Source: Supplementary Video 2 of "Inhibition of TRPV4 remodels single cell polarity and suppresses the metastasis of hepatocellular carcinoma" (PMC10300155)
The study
The authors grow human liver cancer cells without attachment, on plates coated with non-adhesive poly-HEMA, and test how TRPV4, calcium signalling and GL-V9, a synthetic flavonoid derived from wogonin, bear on the cells' cortical polarity, movement, adhesion to endothelial cells and metastasis.

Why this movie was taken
It is the GL-V9 half of a pair; Video 1 shows untreated cells. MHCC-97H cells were pretreated, cultured in suspension and followed on a live-cell workstation for 24 h to measure distance and speed of single cells. The view is a single grey transmitted-light panel; no fluorescent marker is described. A green line near the upper left of the last frame is an overlay, probably a cell track, but this is not explained. The paper does not identify the lines and texture in the background. GL-V9 dose, frame interval and scale are not given for this movie; no clock or scale bar is visible.

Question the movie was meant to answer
How do suspension-grown MHCC-97H cells move over time after exposure to GL-V9?

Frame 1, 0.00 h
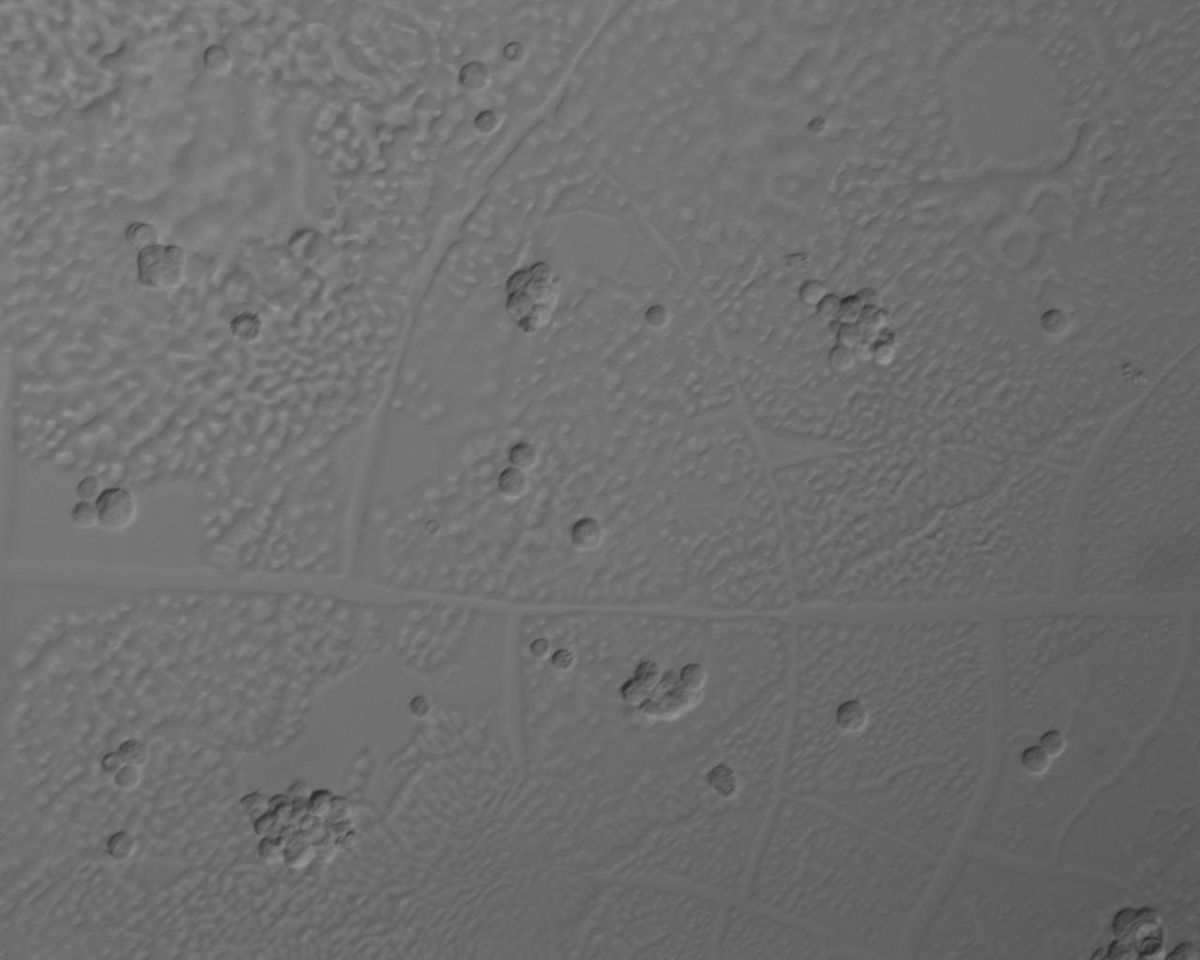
MHCC-97H liver cancer cells are being held without a surface to grip, a simple stand-in for tumour cells that have lost their tissue anchorage. Poly-HEMA blocks the protein adsorption that integrins need, so cells cannot build focal adhesions or spread; the cracked, wrinkled layer beneath them is probably that coating rather than living material. Without adhesions, shape is set mainly by the actomyosin cortex under the membrane. In other detached tumour cells, this cortex can become polarised, with actin, myosin and ezrin-family linkers concentrated at one pole, and calcium entering through channels such as TRPV4 can tune its contractility. The experiment asks how far and how fast single cells move after GL-V9 pretreatment; any drug effect needs the untreated movie for comparison.

At the start, the cells are rounded, with no spread lamellae, as expected when attachment fails. Some are alone, while others sit in pairs, triplets or grape-like clusters, suggesting cell–cell adhesion, probably through cadherins, or incomplete dissociation. Most singles have smooth outlines, but one near a squarish small aggregate has a knobbly rim, which could be cortical blebbing or early death. A still frame cannot reveal motility, and transmitted light cannot show calcium or cortical polarity.

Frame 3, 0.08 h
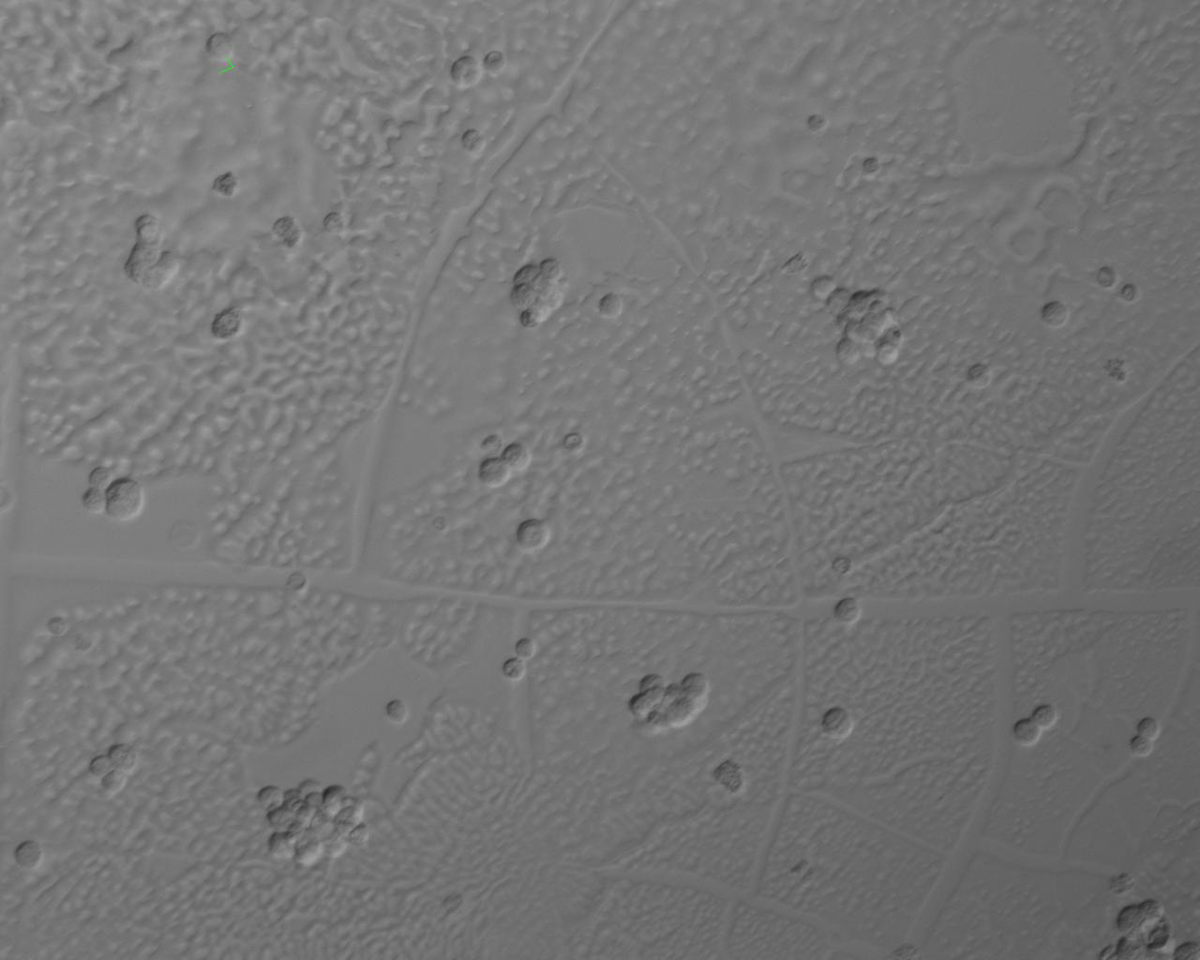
Unattached MHCC-97H cells are still settling and drifting, so these displacements cannot yet be read as migration. Additional cells and ragged bodies have come into view between the original ones, and a few faint rings probably lie above or below focus, as expected if a suspension is sedimenting. Several singles shifted the same way relative to the coating without a lamella or elongated body, while the large clusters kept their places on it. That shared direction points to medium flow or convection: with little adhesion, light singles are easily carried, whereas clusters are heavier or touch the coating at more points. Cortex-driven motion could add to this but cannot be separated here.

Contacts are also changing. A small cell has come to rest beside a pair, making a triplet, and the squarish aggregate has become elongated with its small neighbour at one end, through rolling or rearrangement. The knobbly cell stays rough-rimmed, leaving both blebbing and early death possible.

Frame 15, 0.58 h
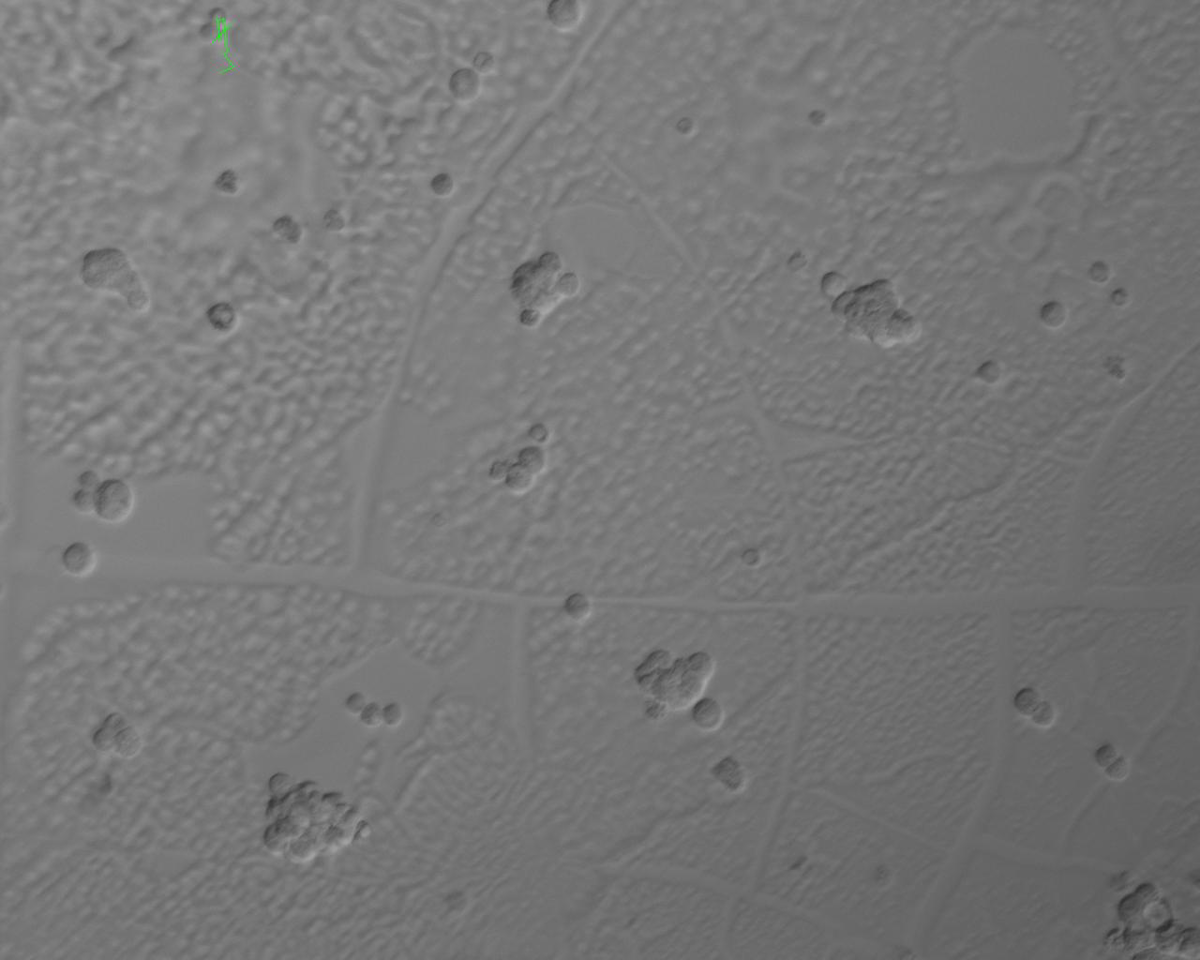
Drifting MHCC-97H cells are being caught by neighbours, and some small aggregates are tightening. Beside the upper central cluster, a single makes contact early and stays. A pair meets a lone cell to form a row of three, and another single creeps up to the lower central cluster, touching it only at the end. Cells stick where they collide, probably through cadherins, although contact alone cannot prove a junction. The leftmost aggregate becomes a smooth pear shape and boundaries blur in the cluster to the right, consistent with cadherin adhesion and cortical tension compacting them; rotation may contribute.

Two round singles travel far in the same direction along a coating seam, in unequal steps and without visible protrusions, favouring flow or rolling over crawling. Several other singles hardly move, so local flow and contact with the coating probably matter too. The overlay trace lengthens beside a small cell that shifts early, then mostly jitters, supporting its reading as a track.

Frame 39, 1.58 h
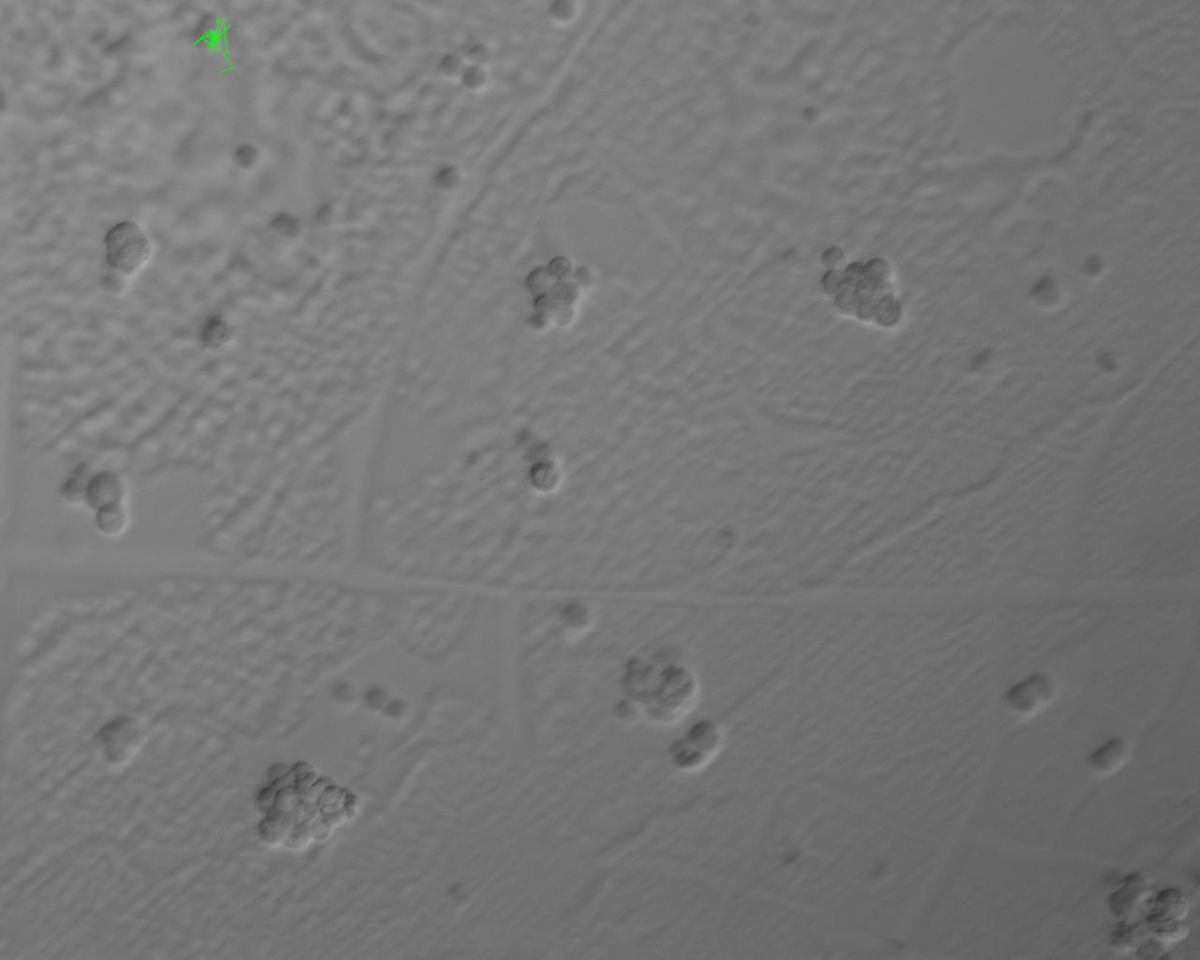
MHCC-97H cells are reshaping their contacts rather than dispersing. The single on the coating seam rolls up to the large cell of a nearby trio and stays. Beneath the lower central cluster, the cell that had just touched it separates, meets the angular body next to it and forms a compact pair. This qualifies my earlier "cells stick where they collide": brief touches can be reversible, probably because cadherin junctions need time to mature.

The leftmost aggregate draws in its tail and rounds up, and two doublets on the right become smooth ovals, consistent with cortical tension widening cell–cell contacts, although rotation and softer focus could contribute. The knobbly cell's outline keeps changing, favouring active blebbing but not separating live from apoptotic blebbing.

The tracked cell's path becomes a star around one spot: repeated excursions with little net travel, so path length alone would overstate its migration. Jitter or tracking error could add to this, and no drug effect can be inferred.

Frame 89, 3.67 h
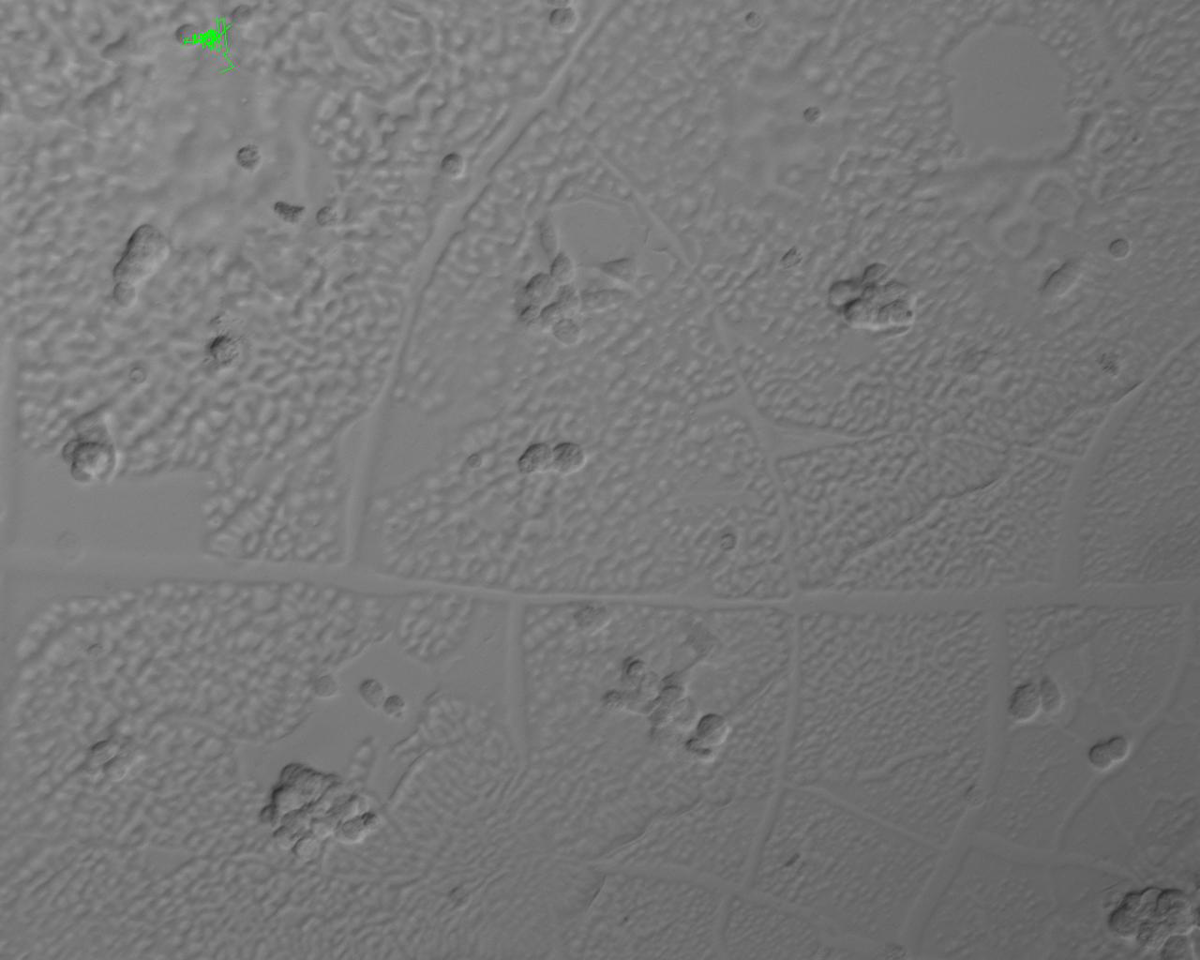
Some clustered MHCC-97H cells now appear to be gaining a foothold. From about 2.6 h the upper central cluster puts out thin, angular extensions toward a smooth patch in the coating, and by 3.4 h one cell lies along the patch rim as a separate spindle. A flat, grainy, four-sided cell also appears at the edge of the lower central cluster from about 2.3 h. These are probably actin-driven lamellae where the anti-adhesive layer is thin or missing. My earlier assumption that spreading was blocked everywhere is therefore less secure.

Contacts are loosening in one place and tightening in another. The lower central cluster opens into a chain reaching the pair below, whereas the left trio packs into a compact stack, mostly after 3 h, suggesting that cell–cell adhesion and cortical tension balance differently between groups. With sharper focus, both right-hand doublets show clefts and the leftmost aggregate shows its tail, so the compaction I described there was largely focus or rotation.

One rounded cell shrinks into a dark, angular body, and the knobbly cell gains granular material alongside, both consistent with death but not proof. The tracked cell still lingers locally.

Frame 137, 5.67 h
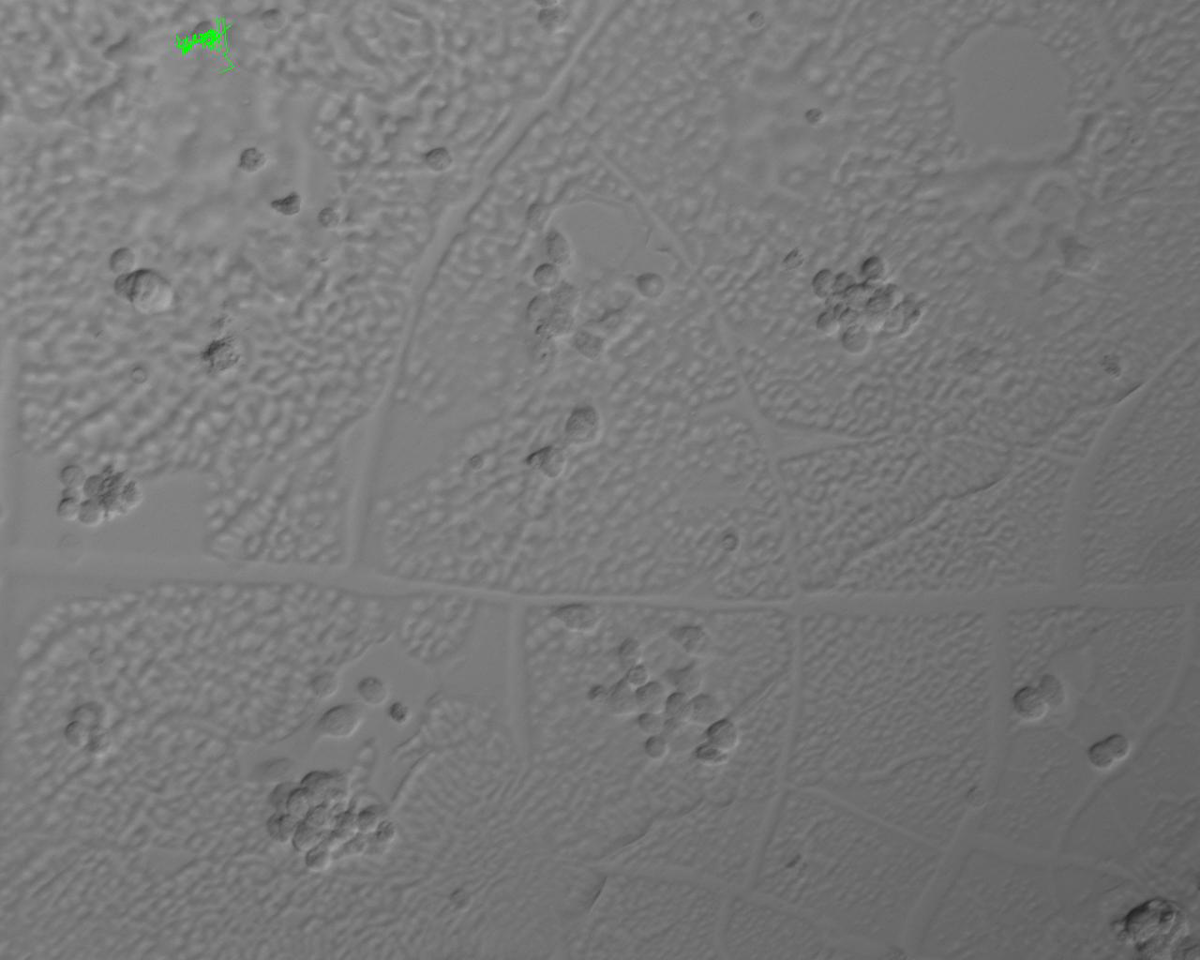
MHCC-97H cells are crawling out of two clusters, and the left trio changes abruptly through probable division and break-up. At the edge of the lower-left cluster, a cell pushes a broad, fan-shaped lamella onto the neighbouring smooth patch by about 4.8 h, pulls free by 5.25 h and ends about one cell diameter away. Beside the upper central cluster, two cells travel along the patch rim; one ends over a cell diameter out and rounds up. The foothold I inferred therefore supports short-range crawling, probably where the coating is missing.

The left trio unpacks by 4 h, its cells smooth until about 5 h. Between 5.08 and 5.17 h the largest opens into several round lobes around a centre, then turns granular by 5.33 h; multipolar division, apoptotic blebbing, anoikis or drug toxicity could each do this. A smaller sphere beside it becomes two similar bodies at about 5.25 h, probably by cytokinesis.

The lower central chain widens as flat, angular cells separate, favouring traction over passive rounding. The upper right cluster opens into round cells after 5 h, although focus changes then too. The leftmost aggregate tumbles, its small cell reappearing at the opposite end, while the tracked cell remains local.

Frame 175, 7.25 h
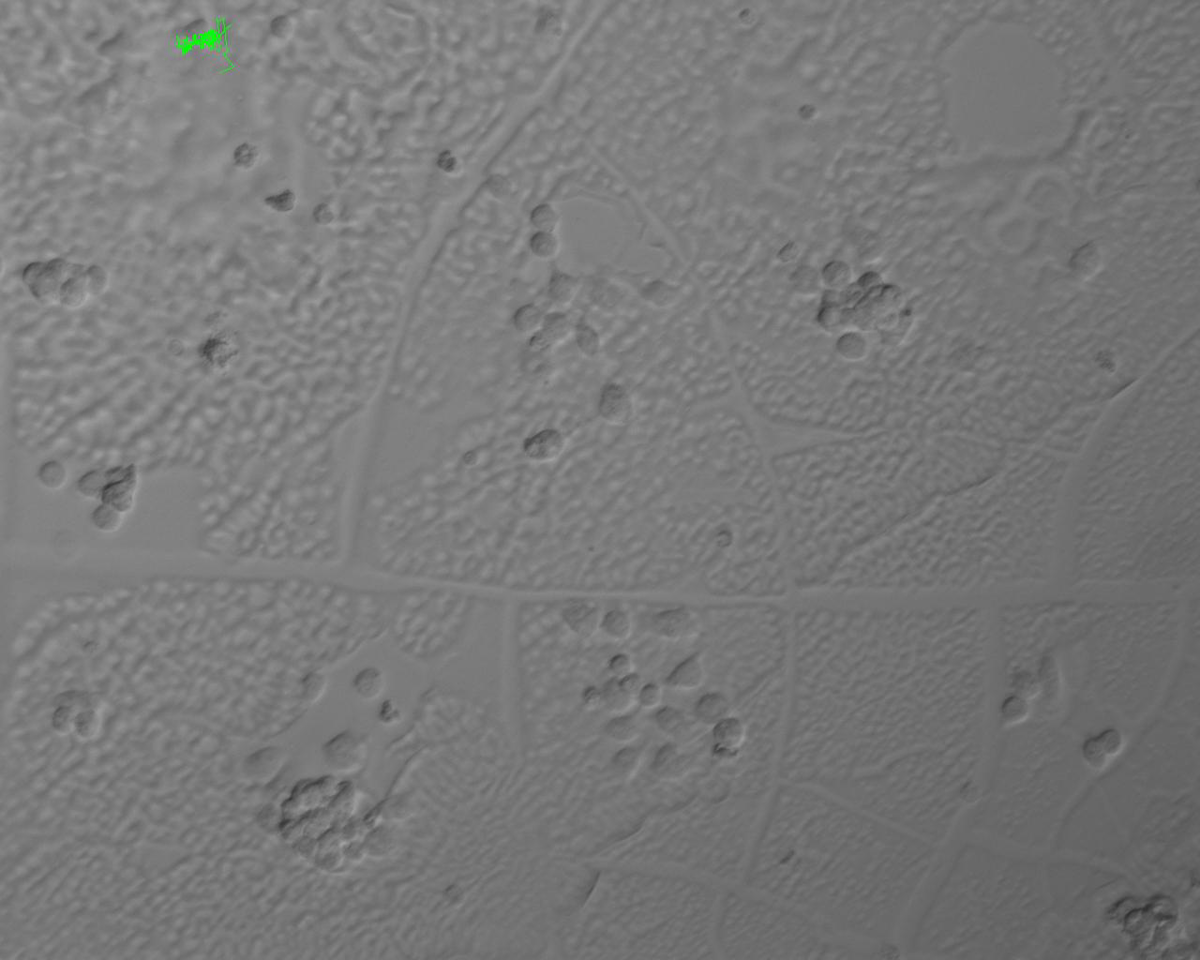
MHCC-97H cells are loosening from one another, partly by gripping the substrate, and a few are probably dying. In the lower central group, cells spread apart while several stay flat or triangular, so substrate traction probably helps pull weak cadherin contacts open. The cell that crawled out of the lower-left cluster extends the other way at about 6.4 h, rounds into a disc by 6.7 h and drifts back, so its crawling does not persist. Below the upper central cluster, two former neighbours separate and leave a thin strand between them by about 6.5 h, probably a membrane tether.

The leftmost aggregate tumbles and drifts sideways, then between about 6.5 and 6.7 h opens into a row of rounded cells. It had held several cells stacked together, so its earlier smoothness was not fusion.

The left trio's lobes persist as smooth, near cell-sized spheres, and one moves clear while a dark, wrinkled body stays with the rest. Some lobes were therefore whole cells, probably including the recent daughters, around one damaged cell.

One single near the coating seam turns rough around 6.2 h and then contracts into a small dark body; another above the lower-left cluster becomes ragged. Both suggest apoptosis, without a marker to confirm it or link it to GL-V9. The overlay track barely grows.

